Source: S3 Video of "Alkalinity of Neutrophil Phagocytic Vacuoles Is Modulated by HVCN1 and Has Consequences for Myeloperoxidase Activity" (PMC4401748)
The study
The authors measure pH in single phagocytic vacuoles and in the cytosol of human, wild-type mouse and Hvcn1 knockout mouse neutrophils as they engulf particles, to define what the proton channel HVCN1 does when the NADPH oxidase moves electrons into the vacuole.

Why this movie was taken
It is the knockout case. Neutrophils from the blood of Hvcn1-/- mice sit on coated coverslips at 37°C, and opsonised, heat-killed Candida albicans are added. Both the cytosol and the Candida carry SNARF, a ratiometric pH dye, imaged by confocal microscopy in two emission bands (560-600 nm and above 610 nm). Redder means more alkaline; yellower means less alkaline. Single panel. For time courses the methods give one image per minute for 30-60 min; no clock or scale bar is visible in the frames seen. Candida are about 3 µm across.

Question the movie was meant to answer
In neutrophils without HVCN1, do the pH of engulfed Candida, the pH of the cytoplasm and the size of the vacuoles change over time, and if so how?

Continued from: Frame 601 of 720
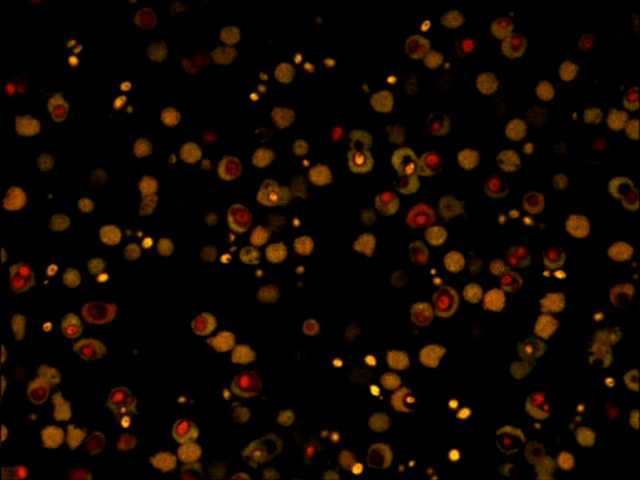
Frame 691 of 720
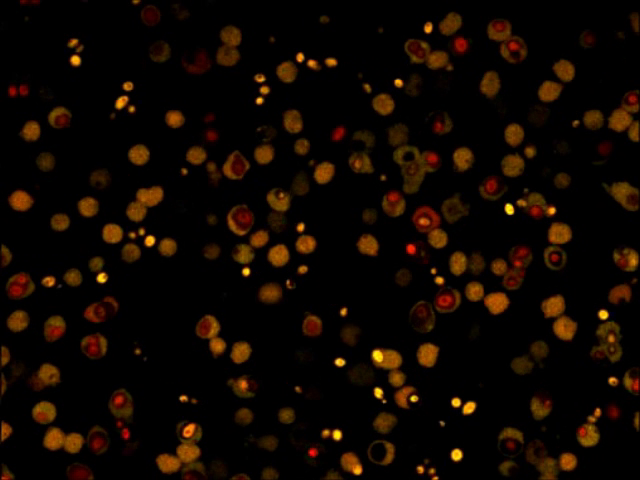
Several established vacuoles lose their alkaline state and then partly or fully regain it, often when a second meal arrives. Their alkaline contents vanish, leaving clear space or a bright, less alkaline yeast, and alkaline prey returns within one to four images. The neutrophil beside the row of free yeast shows this best. Its cytosol had recovered past its resting ratio; as it grips another yeast the cytosol turns less alkaline again, the old vacuole disappears, and the new yeast then becomes alkaline. The oxidase has probably fired a second time. In other hosts the second meal may reopen the first vacuole, or fuse with it, letting SNARF escape and medium reset the pH. Swapped prey remains possible.

Other Candida lose their alkaline ratio without regaining it. In mid-group, a yeast drifts back to nearly the ratio of free yeast while its host looks intact and its cytosol stays strongly alkaline-shifted; the yeast near the bottom does likewise. Here the vacuole no longer holds its prey alkaline, perhaps because the oxidase has stopped or the membrane leaks ions.

One re-formed vacuole leaves its host as a thin rim, consistent with water entry. A prey-free neutrophil near the edge captures a yeast that turns alkaline. The shared yeast in mid-group only dim further, without an alkaline shift.

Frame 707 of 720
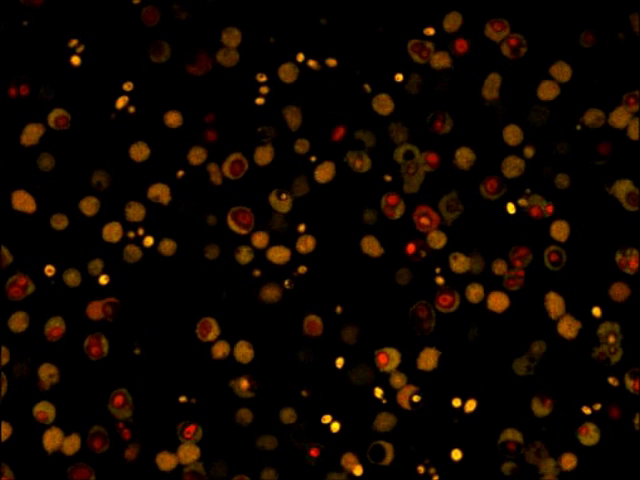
Bright, less alkaline Candida inside or against neutrophils are switching to the alkaline state, as expected when the oxidase starts, or resumes, consuming protons in a sealed vacuole. The clearest case is a neutrophil with a free-ratio yeast at its edge: the yeast now reads strongly alkaline inside, and the cytosol has become less alkaline. The paired shift fits protons stranded by NADPH oxidation without HVCN1, but it happened between two images, too quickly to order the two sides.

In an already vacuolated host near the bottom, a yeast that briefly read less alkaline turns strongly alkaline again. Yeast at two other hosts shift too, one of them beside the neutrophil that had just taken a second meal.

The late state does not reverse. In mid-group, the host with strongly alkaline cytosol still surrounds a yeast far less alkaline than it once was. The crescent-shaped neutrophil near the bottom likewise keeps bright, unshifted prey in its cavity. Since that cell held alkaline prey earlier and its cytosol is now more alkaline than its neighbours', a spent or leaky vacuole fits better than a new, open cup, though a replacement yeast is possible. One wide cavity stays empty of alkaline signal, and the shared mid-group yeast remains unshifted. Many neutrophils without visible prey change shape but not ratio.

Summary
Neutrophils capture opsonised Candida in a membrane vacuole, where NADPH oxidase exports electrons from the cytosol. From other work, superoxide dismutation consumes vacuolar protons and leaves protons in the cytosol; HVCN1 normally lets them follow, carrying about 90% of the compensating charge (PMC5329019). These cells lack it.

There is no clock. The file holds 44 images, each shown for about 15 frames, so at the stated one image per minute it spans about 43 min. At frame 61 most neutrophils had no visible prey and an alkaline-shifted cytosol. A few free, less alkaline yeast were present by frame 77. By frames 107-121 (3-4 min) the first captors' cytosol had become less alkaline, and engulfed yeast turned alkaline from frames 121-151. New captures repeated this to frame 707, with either compartment visibly first; neutrophils with alkaline prey in plane rose from about 6 at frame 151 to over 30 late. Roomy, alkaline-shifted zones appeared from frame 211. Early feeders then reversed: cytosol recovered from about frame 271 in one host and overshot its resting ratio in at least four by frame 601. Two Candida lost their alkaline ratio without regaining it. Oxidase activity is inferred, not imaged.

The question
Yes, qualitatively. Engulfed Candida became strongly alkaline and mostly stayed so, while free yeast and prey-free neighbours showed no matching shift. Host cytosol became less alkaline around capture, but not permanently: in several older hosts it recovered and became more alkaline than any resting cell's. Many vacuoles enlarged in section (frames 211, 301, 331), nearly doubling in one tracked host whose cell profile was steady, though single planes and focus limit that claim.

The movie answers the pH part clearly in direction and the size part partly. Without calibration it gives no pH values, and alone it cannot assign the changes to HVCN1 loss or the oxidase. In the paper's companion movie of human neutrophils, engulfed yeast read less alkaline after DPI, which supports a role for the oxidase but is not a matched mouse control.

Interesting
1. Cytosolic acidification reverses and overshoots (frames 451-707), and in one such host the Candida then returns nearly to the ratio of free yeast. A companion movie of an Hvcn1-/- neutrophil carries the authors' labels for the same order, ending with release of the yeast to a neighbour. Confidence in the shift is high, in its cause low: persistent acid extrusion, a failing oxidase or a leaky vacuole. An exchanger inhibitor, late DPI and a death dye would separate these.

2. Two neutrophils sharing a yeast acidified without the yeast turning alkaline (frame 601, still unshifted at 707). An unsealed cup may run the oxidase while medium buffers the gap; incomplete closure has been proposed for less alkaline vacuoles (PMC5329019). Confidence is low to moderate. A membrane-impermeant quencher, with z-stacks, would test sealing.

3. Several hosts lost and then partly or fully regained alkaline contents, often as they gripped a second yeast (frames 391-407, 451-497, 631-677); one re-acidified its recovered cytosol as it did so. A second meal may reopen or fuse with the first vacuole and restart the oxidase. Confidence is moderate for the second burst, low for reopening. Differently labelled yeast added sequentially, with fast z-stacks and a fluid tracer, would test it.

